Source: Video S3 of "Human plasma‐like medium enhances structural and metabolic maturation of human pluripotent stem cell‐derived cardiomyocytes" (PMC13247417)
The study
The authors differentiate human pluripotent stem cells (lines WTC11, H9 and IMR90-4) into cardiomyocytes, then culture them from Day 16 to Day 30 in either human plasma-like medium (HPLM/B27) or RPMI/B27 with glucose matched at 5 mM, and compare gene expression, structure, calcium handling and metabolism.

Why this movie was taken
It is the representative calcium recording for the RPMI/B27, 5 mM glucose condition at Day 30; a companion movie shows HPLM/B27. Cells on Matrigel-coated imaging plates were loaded with the FLIPR Calcium 6 dye (green, brighter when intracellular calcium rises), a single-wavelength intensity indicator, so resting brightness can also vary with dye loading. Single panel, widefield fluorescence, 20x. The methods describe 20 s recordings; the frame interval is not stated and no clock is printed. The cell line shown is not stated. Scale bar 100 µm.

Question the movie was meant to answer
How does intracellular calcium behave over time in cardiomyocytes kept in this medium, and how do individual cells in the field compare?

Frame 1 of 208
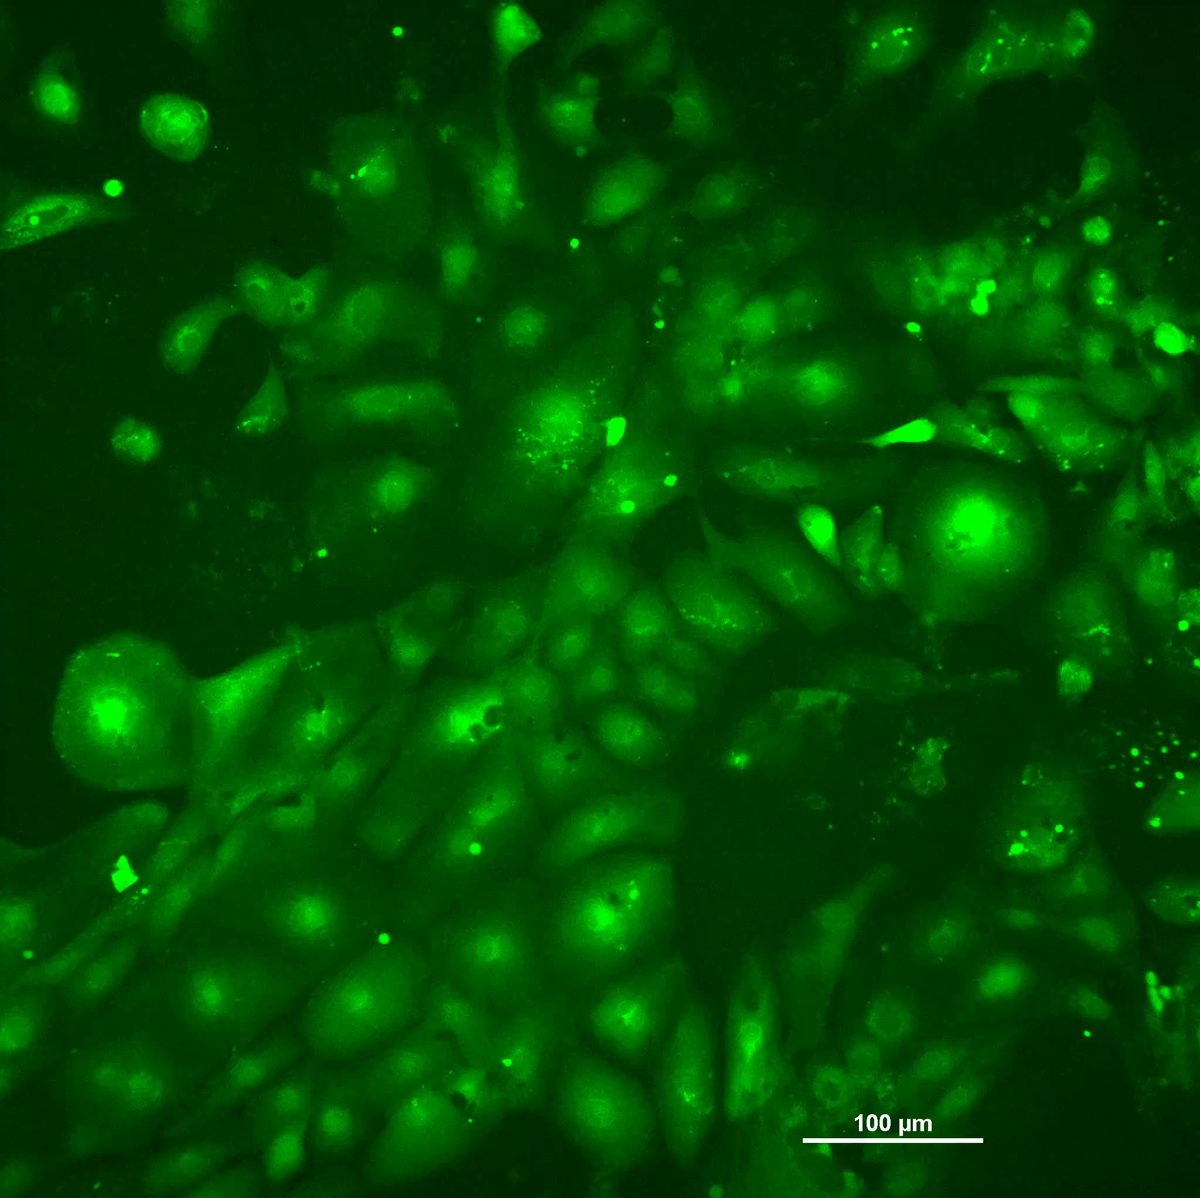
These are human stem cell-derived cardiomyocytes at Day 30, kept since Day 16 in RPMI/B27 with 5 mM glucose. In such cells an action potential normally opens L-type calcium channels, and the entering calcium triggers more release from the sarcoplasmic reticulum through ryanodine receptors. Calcium then binds troponin to drive contraction, and SERCA and the sodium-calcium exchanger clear it. Immature cardiomyocytes often fire spontaneously, and gap junctions can pass each beat to neighbours. The recording tests whether calcium cycles here, how regularly, and whether cells rise together.

The culture is uneven: cells pack into a nearly continuous sheet on one side of the field, where electrical coupling is possible, while others sit isolated or beside bare gaps. Most are polygonal, rounded or short spindles, without a common alignment, which suggests limited structural maturity, though non-myocytes may be among them. Most cells show modest Calcium 6 signal, so the sheet is probably near rest, but one frame cannot establish the phase of a beat. The brighter cell centres probably reflect thickness around the nucleus as much as calcium. A few small, compact cells are intensely bright; they could be calcium-overloaded and injured, or simply thick or heavily dye-loaded. Whether their signal cycles will help separate these possibilities.

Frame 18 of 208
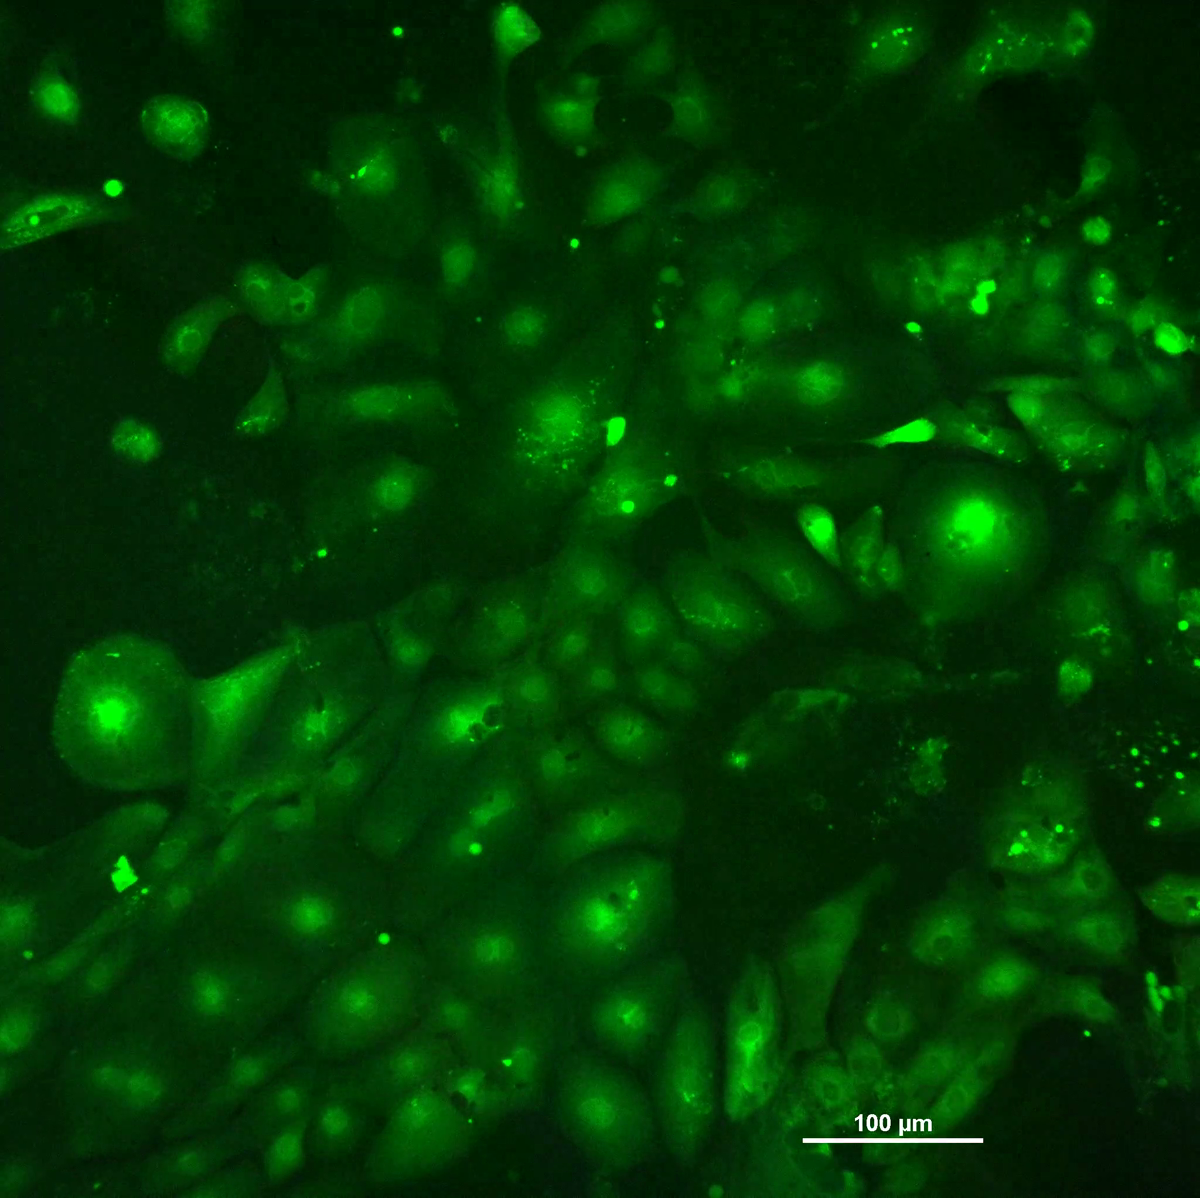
The sheet fires and clears a shared calcium transient: Calcium 6 signal jumps between frames 4 and 6 across many neighbours, stays high to about frame 9, then falls through frame 18. Such a collective rise suggests an action potential spread through gap junctions, with the decline reflecting calcium clearance. The crowded upper cluster and the large round cell beside it complete their rise up to a frame after the sheet, so the wave probably reaches them last. If the 208 frames span the full 20 s, the fall takes roughly a second.

Myocytes across the bare gap, in the lower cluster near the scale bar, rise with this beat and recover somewhat sooner than the sheet. They are therefore probably coupled to it. At frame 18 they jump again while the sheet is still low, which could be a beat of their own or the start of another shared one.

One bright compact cell with a long process, above the sheet, cycles with the beat; several others are too close to saturation to judge. The isolated far-edge cells mostly just drift down.

The sheet now looks dimmer than in frame 1, so it was probably not at rest then, although background haze has also fallen.

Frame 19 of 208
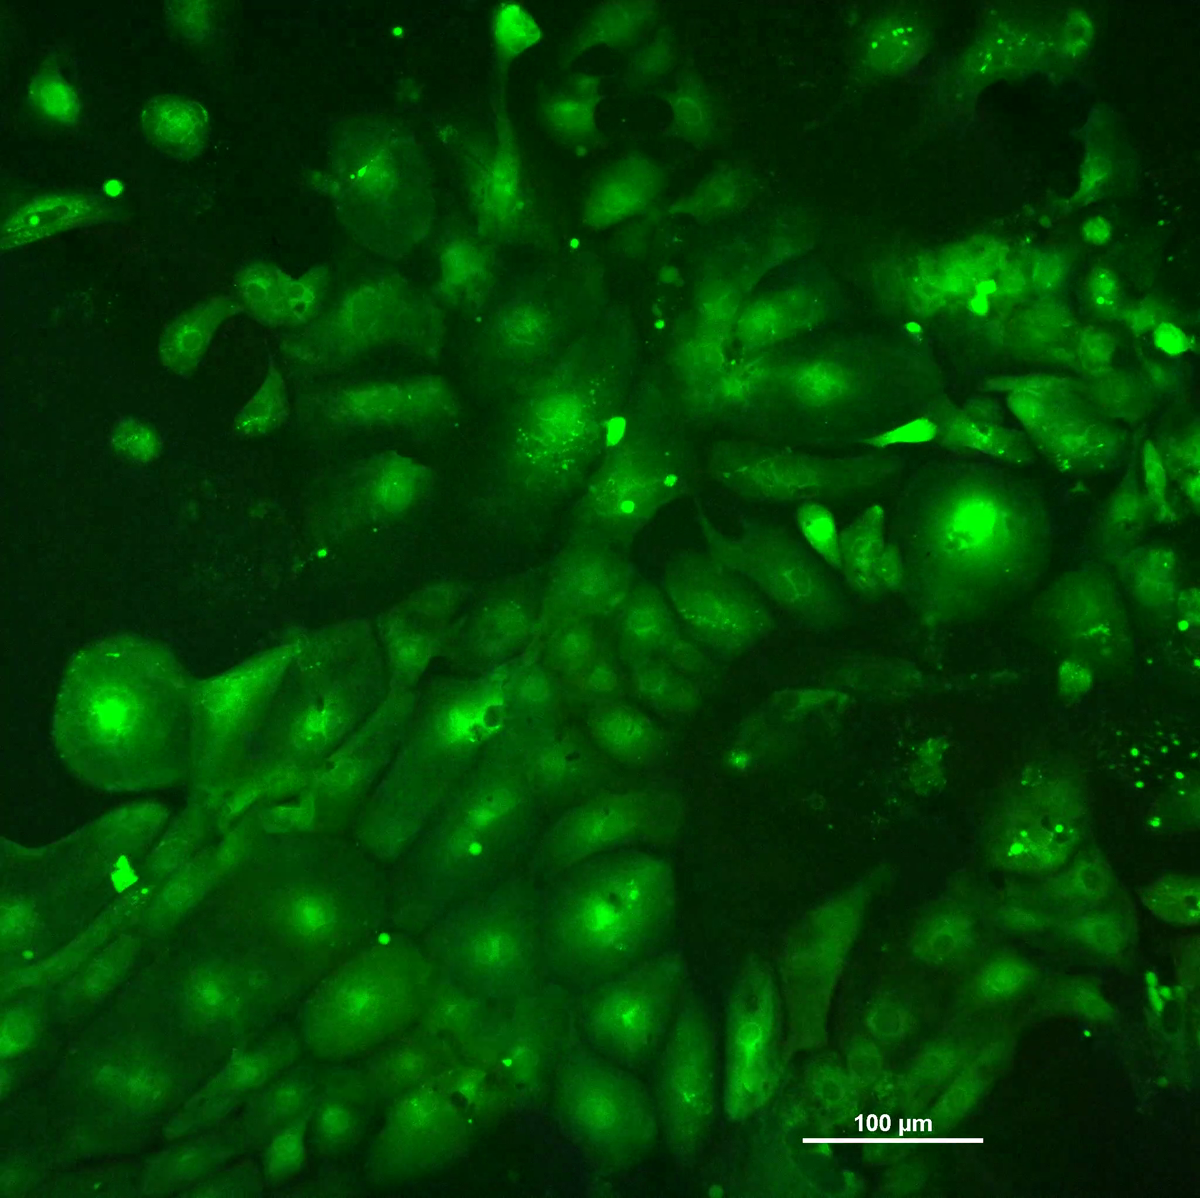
The sheet fires again, one frame after the lower cluster. Calcium 6 signal jumps between two consecutive frames in most of its myocytes, and cells above the sheet and in the crowded upper cluster rise with them. If 208 frames span 20 s, this upstroke takes about 0.1 s, much faster than the preceding decline. That asymmetry fits abrupt calcium entry and sarcoplasmic reticulum release followed by slower pumping and exchange. Signal rises through the outer cytoplasm, so cell borders that had faded at frame 18 reappear, while the nuclear regions change less. The triangular cell at the sheet's edge and the thin margin of its large round neighbour rise as well, so both belong to the coupled group.

Cells hundreds of micrometres apart rise within one frame, as expected for an electrically conducted action potential and too fast for calcium diffusing between cells.

The lower cluster, which jumped at frame 18, is already near its peak and barely changes. Its lead suggests that this impulse came from the cluster's side and crossed the gap after a short delay, though one such sequence could be coincidence. The round far-edge cell stays steady; near saturation hides any change in several compact cells.

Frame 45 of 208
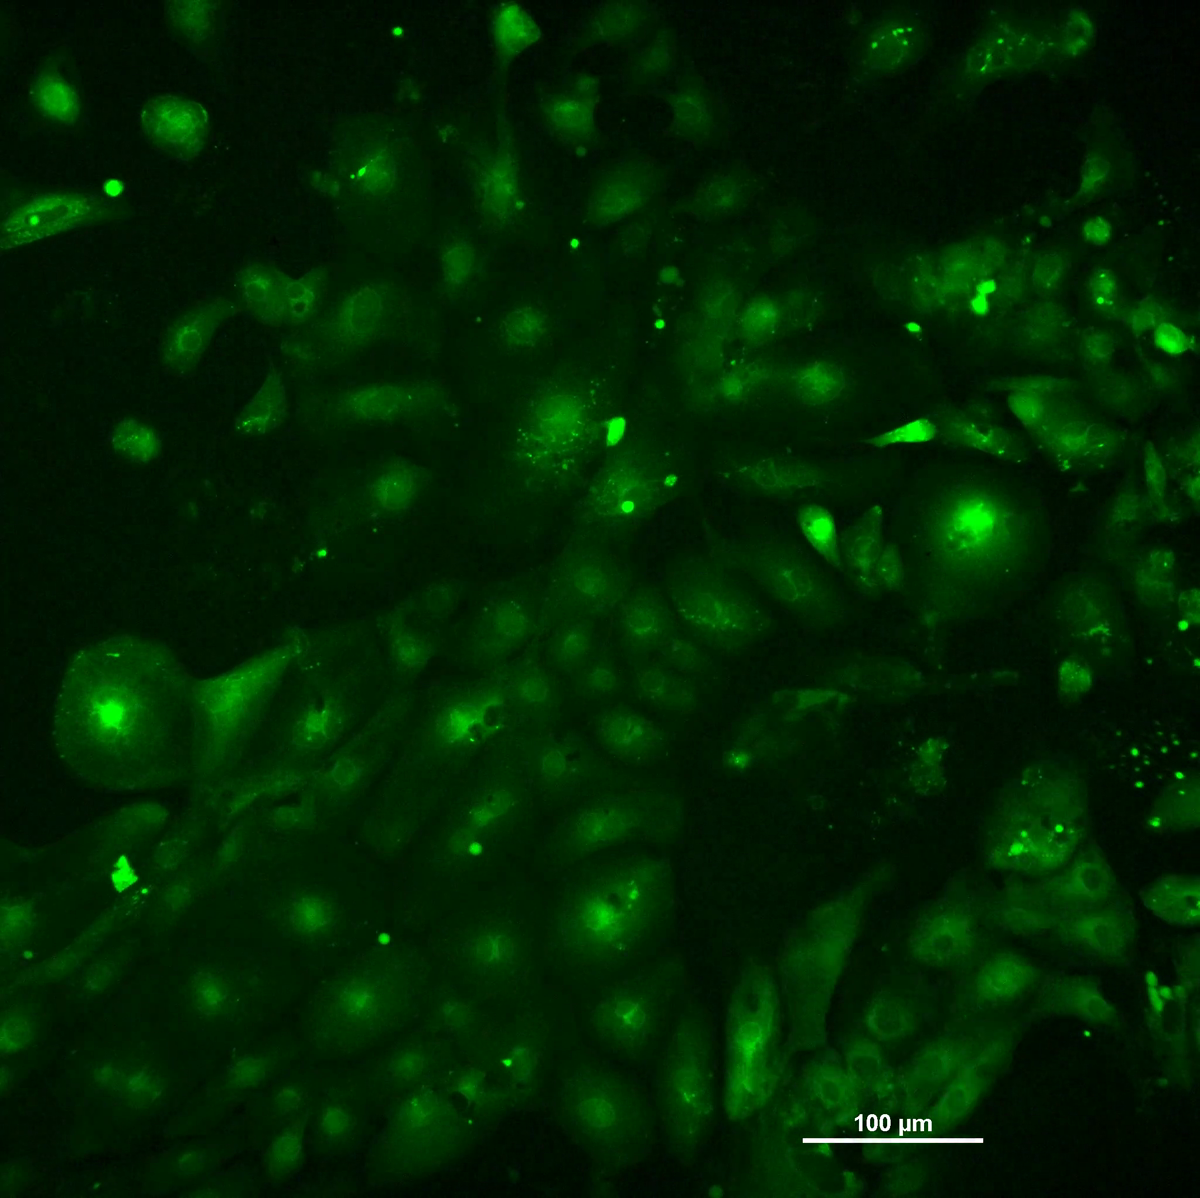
The sheet completes its second transient and then stays quiet. Calcium 6 signal is still high at frame 23, falls steeply by frame 28, then sinks more slowly to its lowest level so far. This fast-then-slow decline probably reflects SERCA and sodium-calcium exchange working against a shrinking calcium load. The outer cytoplasm fades most, leaving dim centres, and the upper cluster, the triangular cell and its round neighbour fade with it, consistent with their coupling.

No new beat occurs in the sheet for 26 frames, though its first two upstrokes were about 14 frames apart. Its rhythm therefore looks irregular, perhaps because an early beat was followed by a pause. No part of the sheet or the lower cluster fires alone during the pause, so any blocked impulse was blocked out of view.

The lower cluster dims along with the sheet, then jumps at frame 45 while the sheet still rests. The same order preceded the second beat.

Two cells keep their own time. The round isolated far-edge cell fires alone near frame 26, and a small cell at the field's edge beside the lower cluster flickers about every seven to eight frames (0.7 s if the movie spans 20 s). Neither drives the sheet.

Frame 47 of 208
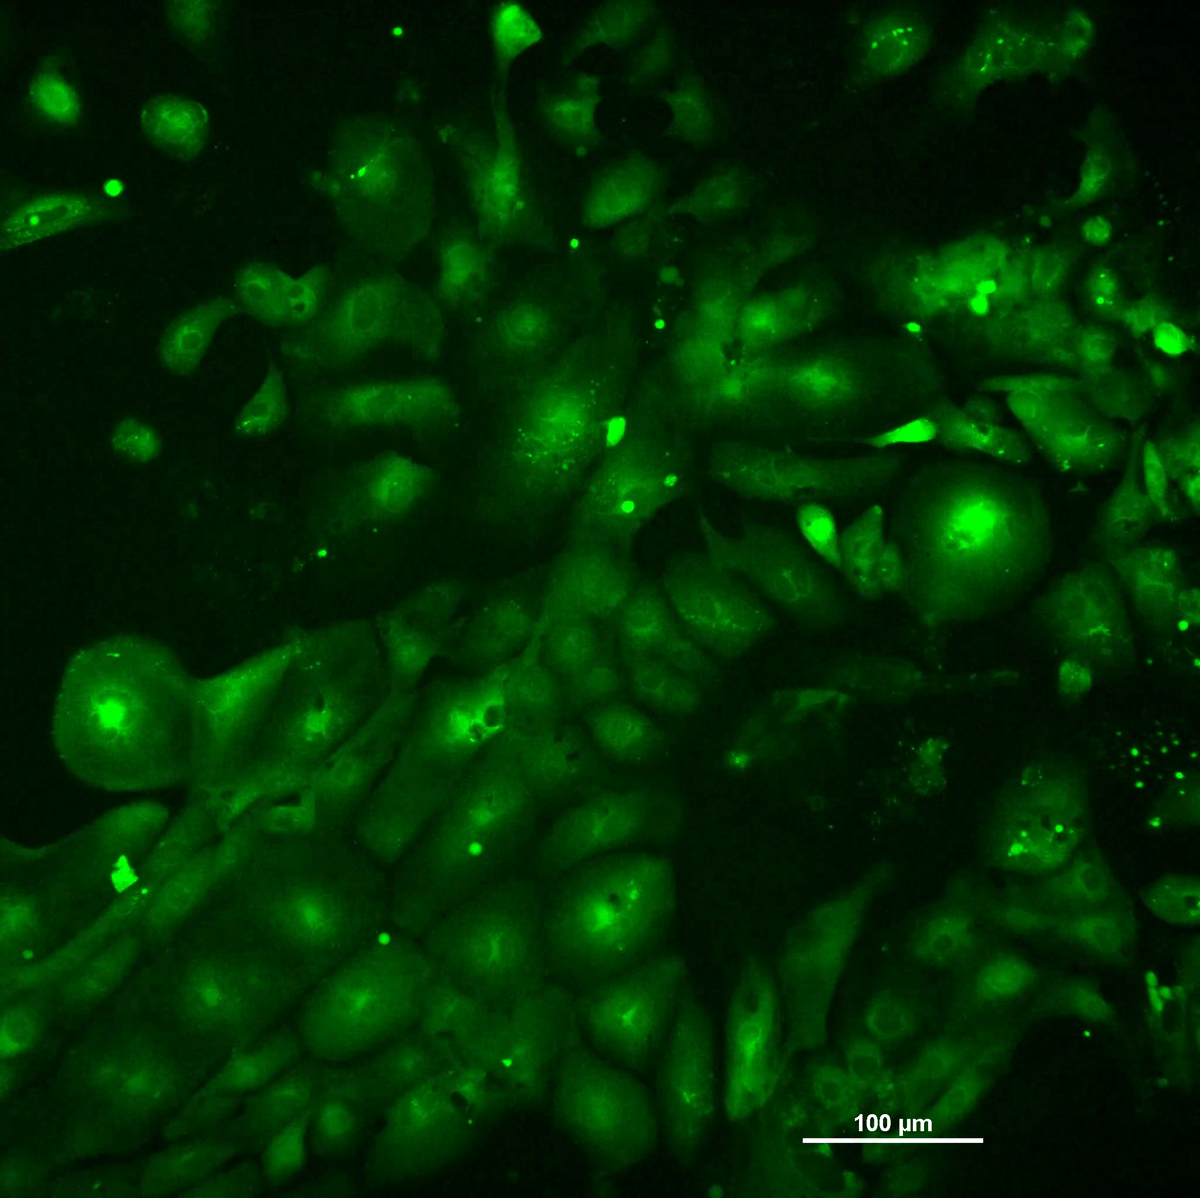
The sheet fires its third beat and ends the pause. The lower cluster rose first, at frame 45; at frame 46 the sheet and the nearby cells above it are about halfway up while the upper cluster and the large round cell have barely begun, and by frame 47 all are high. This order repeats the second beat and suggests an action potential that starts in or beyond the lower cluster, enters the sheet after about 0.1 s (if the movie spans 20 s) and reaches the upper cluster last. Calcium 6 signal fills the outer cytoplasm so that cell borders reappear, as expected when each action potential triggers sarcoplasmic reticulum release.

This beat starts about 27 frames after the second upstroke, roughly 2.6 s, against 14 frames between the first two. The sheet's rhythm is therefore uneven, although its cells still fire together.

The lower cluster dims slightly by frame 47 because its transient began earlier. The triangular cell brightens modestly, and the outer cytoplasm of its round neighbour rises by about 40%, so both are active myocytes. Among the isolated far-edge cells, one rises with the sheet and two stay silent: uncoupled, quiescent or non-myocyte.

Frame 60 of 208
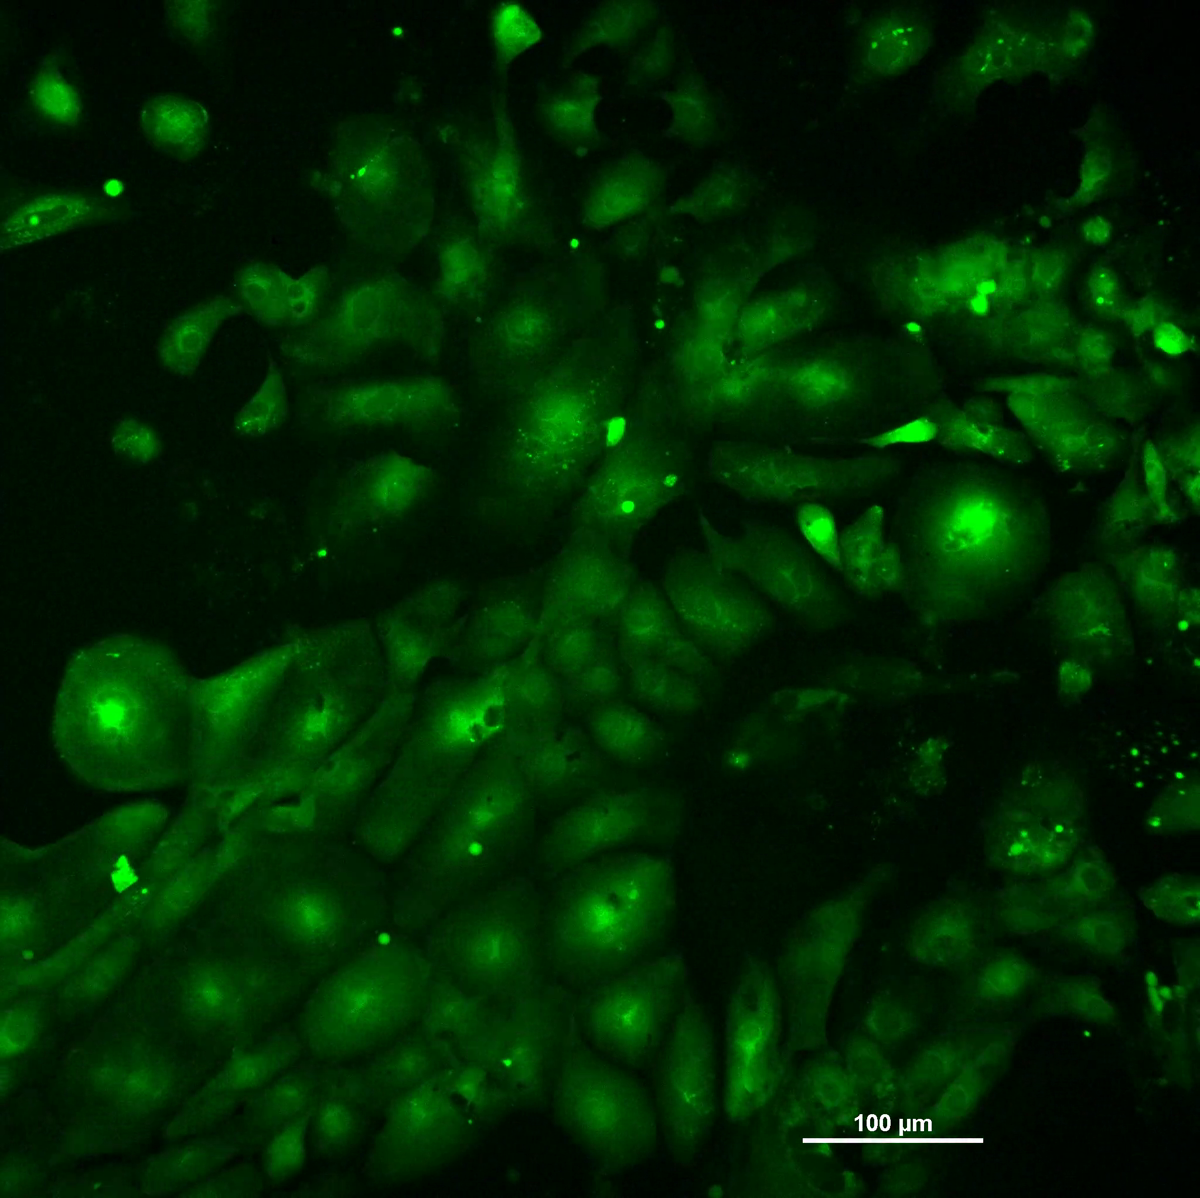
The sheet completes its third transient and fires a fourth soon after. Calcium 6 signal peaks near frame 49, is clearly falling by frame 53 and stays low through frame 58, consistent with uptake by SERCA and export by the sodium-calcium exchanger. By frame 60 it has jumped again in the sheet, the cells above it and the crowded upper cluster. The large round cell beside that cluster dims and brightens with them, supporting its coupling.

Beats three and four are about 13 frames apart, roughly 1.2 s if the movie spans 20 s, against about 27 frames for the preceding interval. The short-long-short spacing could mean paired beats, with each early beat arising from exchanger-driven afterdepolarization, or competing pacemakers with intermittent conduction. More beats are needed to tell.

The lower cluster clears its own transient and then fires in the same frame as the sheet, without the lead it had at the second and third beats. It is therefore coupled beat for beat, but this impulse probably entered by another route. One isolated far-edge cell jumps at frame 58, two frames before the sheet, whereas its round neighbour fires alone near frame 49 and two other far-edge cells stay silent.

